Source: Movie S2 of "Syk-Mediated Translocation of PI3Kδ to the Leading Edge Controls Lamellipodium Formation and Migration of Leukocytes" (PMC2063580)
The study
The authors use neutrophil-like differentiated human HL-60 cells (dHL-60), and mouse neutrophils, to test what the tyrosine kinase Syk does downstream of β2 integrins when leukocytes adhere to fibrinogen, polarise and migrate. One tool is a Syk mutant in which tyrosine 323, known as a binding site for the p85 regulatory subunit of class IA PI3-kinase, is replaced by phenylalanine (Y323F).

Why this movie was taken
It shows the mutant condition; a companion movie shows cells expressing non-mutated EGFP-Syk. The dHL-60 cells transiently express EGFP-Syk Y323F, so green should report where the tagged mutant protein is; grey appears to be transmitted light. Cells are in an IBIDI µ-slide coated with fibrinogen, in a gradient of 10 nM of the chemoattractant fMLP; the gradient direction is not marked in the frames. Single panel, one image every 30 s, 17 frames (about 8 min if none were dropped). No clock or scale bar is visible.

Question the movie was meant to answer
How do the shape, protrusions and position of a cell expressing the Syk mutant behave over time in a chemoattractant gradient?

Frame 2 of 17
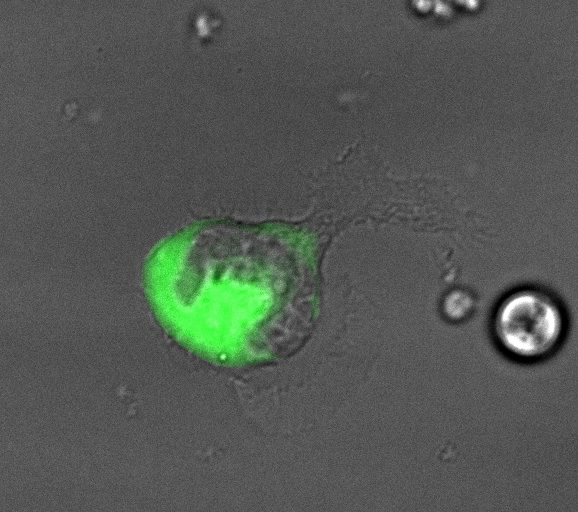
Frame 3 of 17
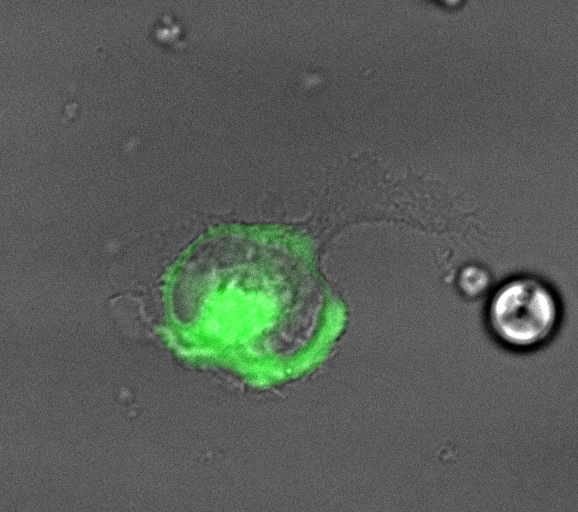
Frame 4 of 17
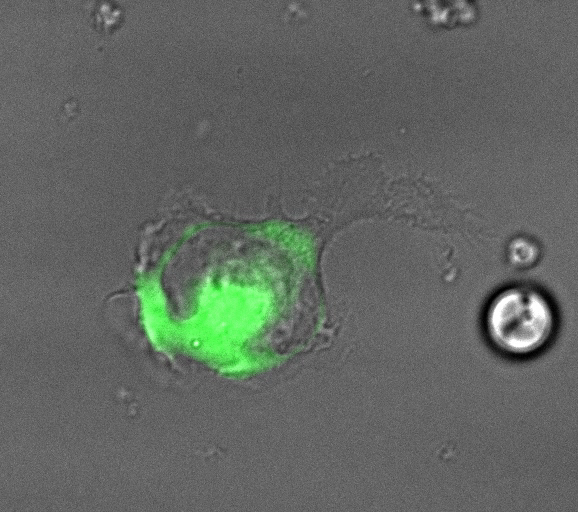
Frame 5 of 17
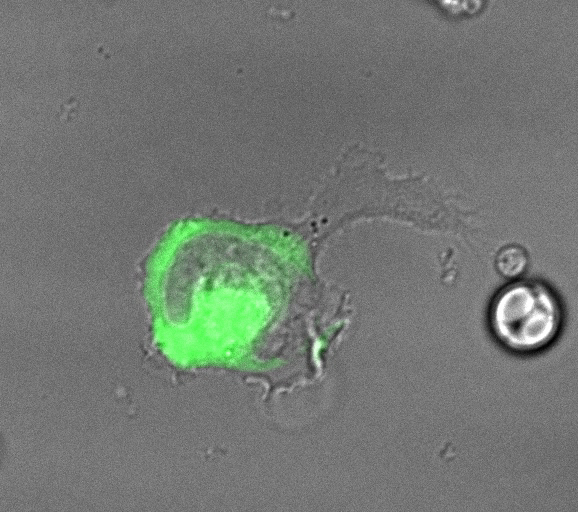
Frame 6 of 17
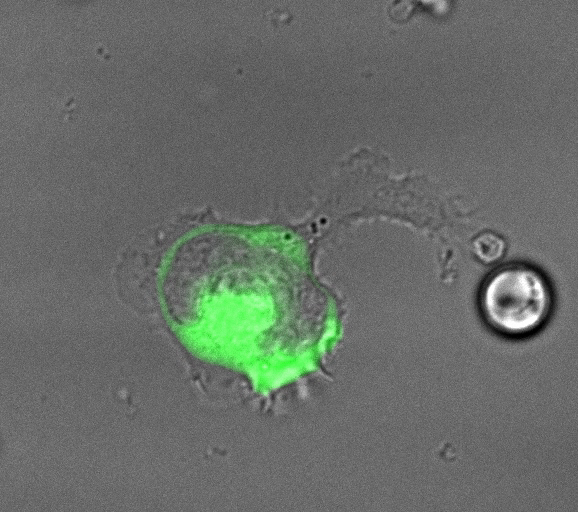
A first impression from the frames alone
Two flanks oscillate in antiphase, with about five left-side fillings in 8 min. Seen: the EGFP-filled side is mainly left at about frames 2, 4-5, 8, 12 and 15, and lower right at about 3, 6, 9-10, 13-14 and 16-17. The left-to-left spacing is about 2.5-4 frames, so the behaviour looks more rhythmic than random protrusion. Known: cortical oscillations with cytoplasm sloshing occur in other cells when contractility and cortical actin are unbalanced. Inference: the mutant cell may have entered an oscillatory regime of the polarity or contractility machinery rather than simply losing polarity. The period is only a few sampling intervals long, so aliasing is a real risk.

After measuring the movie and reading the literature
Thin sheet foretells which side fills next
In one neutrophil-like cell carrying a Syk mutant and stuck by its tail, the fluorescent contents moved repeatedly between two flanks, and in 14 of 16 steps went to the flank where a thin, nearly fluorescence-free sheet had spread furthest 30 seconds earlier.

First, what cannot be tested: there is one mutant cell, no matched tail-held control, no faster sampling and no actin, myosin or volume marker. Cause and mechanism therefore stay open.

The mutant cell does not migrate. It stays attached to a spread tail at its upper right while its free side keeps working. The first reader's observation holds: the green-filled side swaps between left and lower-right flanks (r = -0.82), with left peaks at exactly frames 2, 5, 8, 12 and 15, robust to nearly all settings. Total ring signal varies by only 10%, so contents move rather than brighten; this forces some, but not all, of the antiphase. Drift, repeated frames and clipping do not explain it.

Rhythm is less secure. A period near 100 s beats shuffled and AR(1) series, but there are only 4.5 cycles, spacing regularity fails (p = 0.065), a damped process fits and aliases exist, and the side changes in only 9 of 16 steps. 'Alternating, possibly rhythmic' is justified; 'oscillator' is not.

The useful addition is order. Thin sheets with almost no EGFP spread on one flank, and the contents occupy that flank one frame later. I re-measured this in a fixed outer ring that does not use the EGFP mask: sheet balance against next-frame filling gives r = 0.94, same-frame r = 0.11, with the side right in 14 of 16 steps. None of 4,000 surrogates matched it, even allowing seven lags, and it persists where no EGFP is detected. Against it: the measure was made after looking, weakens at the strictest threshold (best-of-seven p 0.03-0.19), drops to 11 of 16 with one off-centre ring, and the earlier mask-based version failed the seven-lag test (p = 0.13). The strong same-frame opposition in a check was largely masking. Order favours protrusion leading over pure contraction-driven sloshing; it does not prove guidance.

The non-mutated cell shows no such swapping but is elongated and migrating, so neither mutation nor stuck tail can be blamed.

The paper reports multiple unstable lamellipodia and reduced migration, illustrated by five frames of what appears to be another cell, without alternation or order in passages read. Antiphase lamellipodia are known in melanoma, front competition in HL-60, and alternating pseudopods with cytoplasm inflow in Dictyostelium. This is a new case of a known kind.

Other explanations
1. Alternation without a clock (random competing protrusions, refractoriness, conserved volume): about 55% as the account of the rhythm. For: 4.5 cycles in one cell, spacing p = 0.065, AR(2) suffices, side changes in only 9 of 16 steps. Against: permutation and AR(1) p <= 0.002 for left-minus-right. Compatible with the sheet lead.
2. Contraction- or pressure-driven sloshing, the first reader's mechanism: about 15%. For: total ring EGFP nearly constant. Against: the sheet is already out on the empty side before filling. Contraction of the other flank may still supply the push; no myosin reporter.
3. Aliased faster rhythm (about 23 or 42 s): about 12%. For: 30-s sampling; neutrophil pseudopods can grow for only about 5 s. Against: the sheet predicts filling across one frame with r up to 0.97, which suggests continuity; a phase-locked fast rhythm could mimic it.
4. Specific recruitment of Syk Y323F to the filled flank: about 10%. For: paper reports EGFP enrichment at lamellipodia (Fig 1D). Against: the outermost sheets are nearly EGFP-free. Untested without a volume dye.
5. Drift, focus, clipping or frame-order artefact: <5%.

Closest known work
Nearest: PMC5436877 (opened), melanoma cells on fibronectin post arrays with two lamellipodia oscillating out of phase, modelled as competition with Rac/Rho and adhesion feedback. Same: antiphase competing lamellipodia. Differs: melanoma, PI3K hot spots, opposite ends along a topographic axis. Left as new: a tail-held neutrophil-like cell, roughly 100 s, and an EGFP-poor sheet that predicts the side of the next bulk filling.
PMC2668753 (opened): Dictyostelium pseudopods alternate right/left and cytoplasm flows into the new one; about 15-s interval, migrating. The sheet-then-fill order is therefore familiar in kind.
PMC10150694 (opened): HL-60 fronts compete in bifurcating channels and one wins; no repeated cycling in passages read.
PMC10553818 (opened): Cdc42-null HL-60 fronts appear to oscillate in width and split.
PMC7725310 (opened): neutrophil and Dictyostelium pseudopods, first inhibits second; filling with cytoplasm described.
PMC5614560 (opened): HL-60 pseudopods are thin sheets.
PMC3305346 (opened): curvature waves on alternating sides of Dictyostelium.
PMC6705860 (opened): microglia zigzag, about 2 min between turns.
PMC8666840 (abstract only): oscillatory Dictyostelium mode.

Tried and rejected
Whole-field drift: rejected. Dependence of antiphase on threshold, centre, radius: rejected. Antiphase as pure closure: explains part. Spacing regularity as proof of a clock: failed, p = 0.065. Side flip every frame: rejected, 9 of 16. Sheet always opposite the filled side in the same frame: weak, 11 of 17, and r near zero with the fixed ring, so the strong same-frame opposition in a check was largely masking. Non-mutated cell as matched negative: rejected. Fillings climbing toward the tail: too coarse.

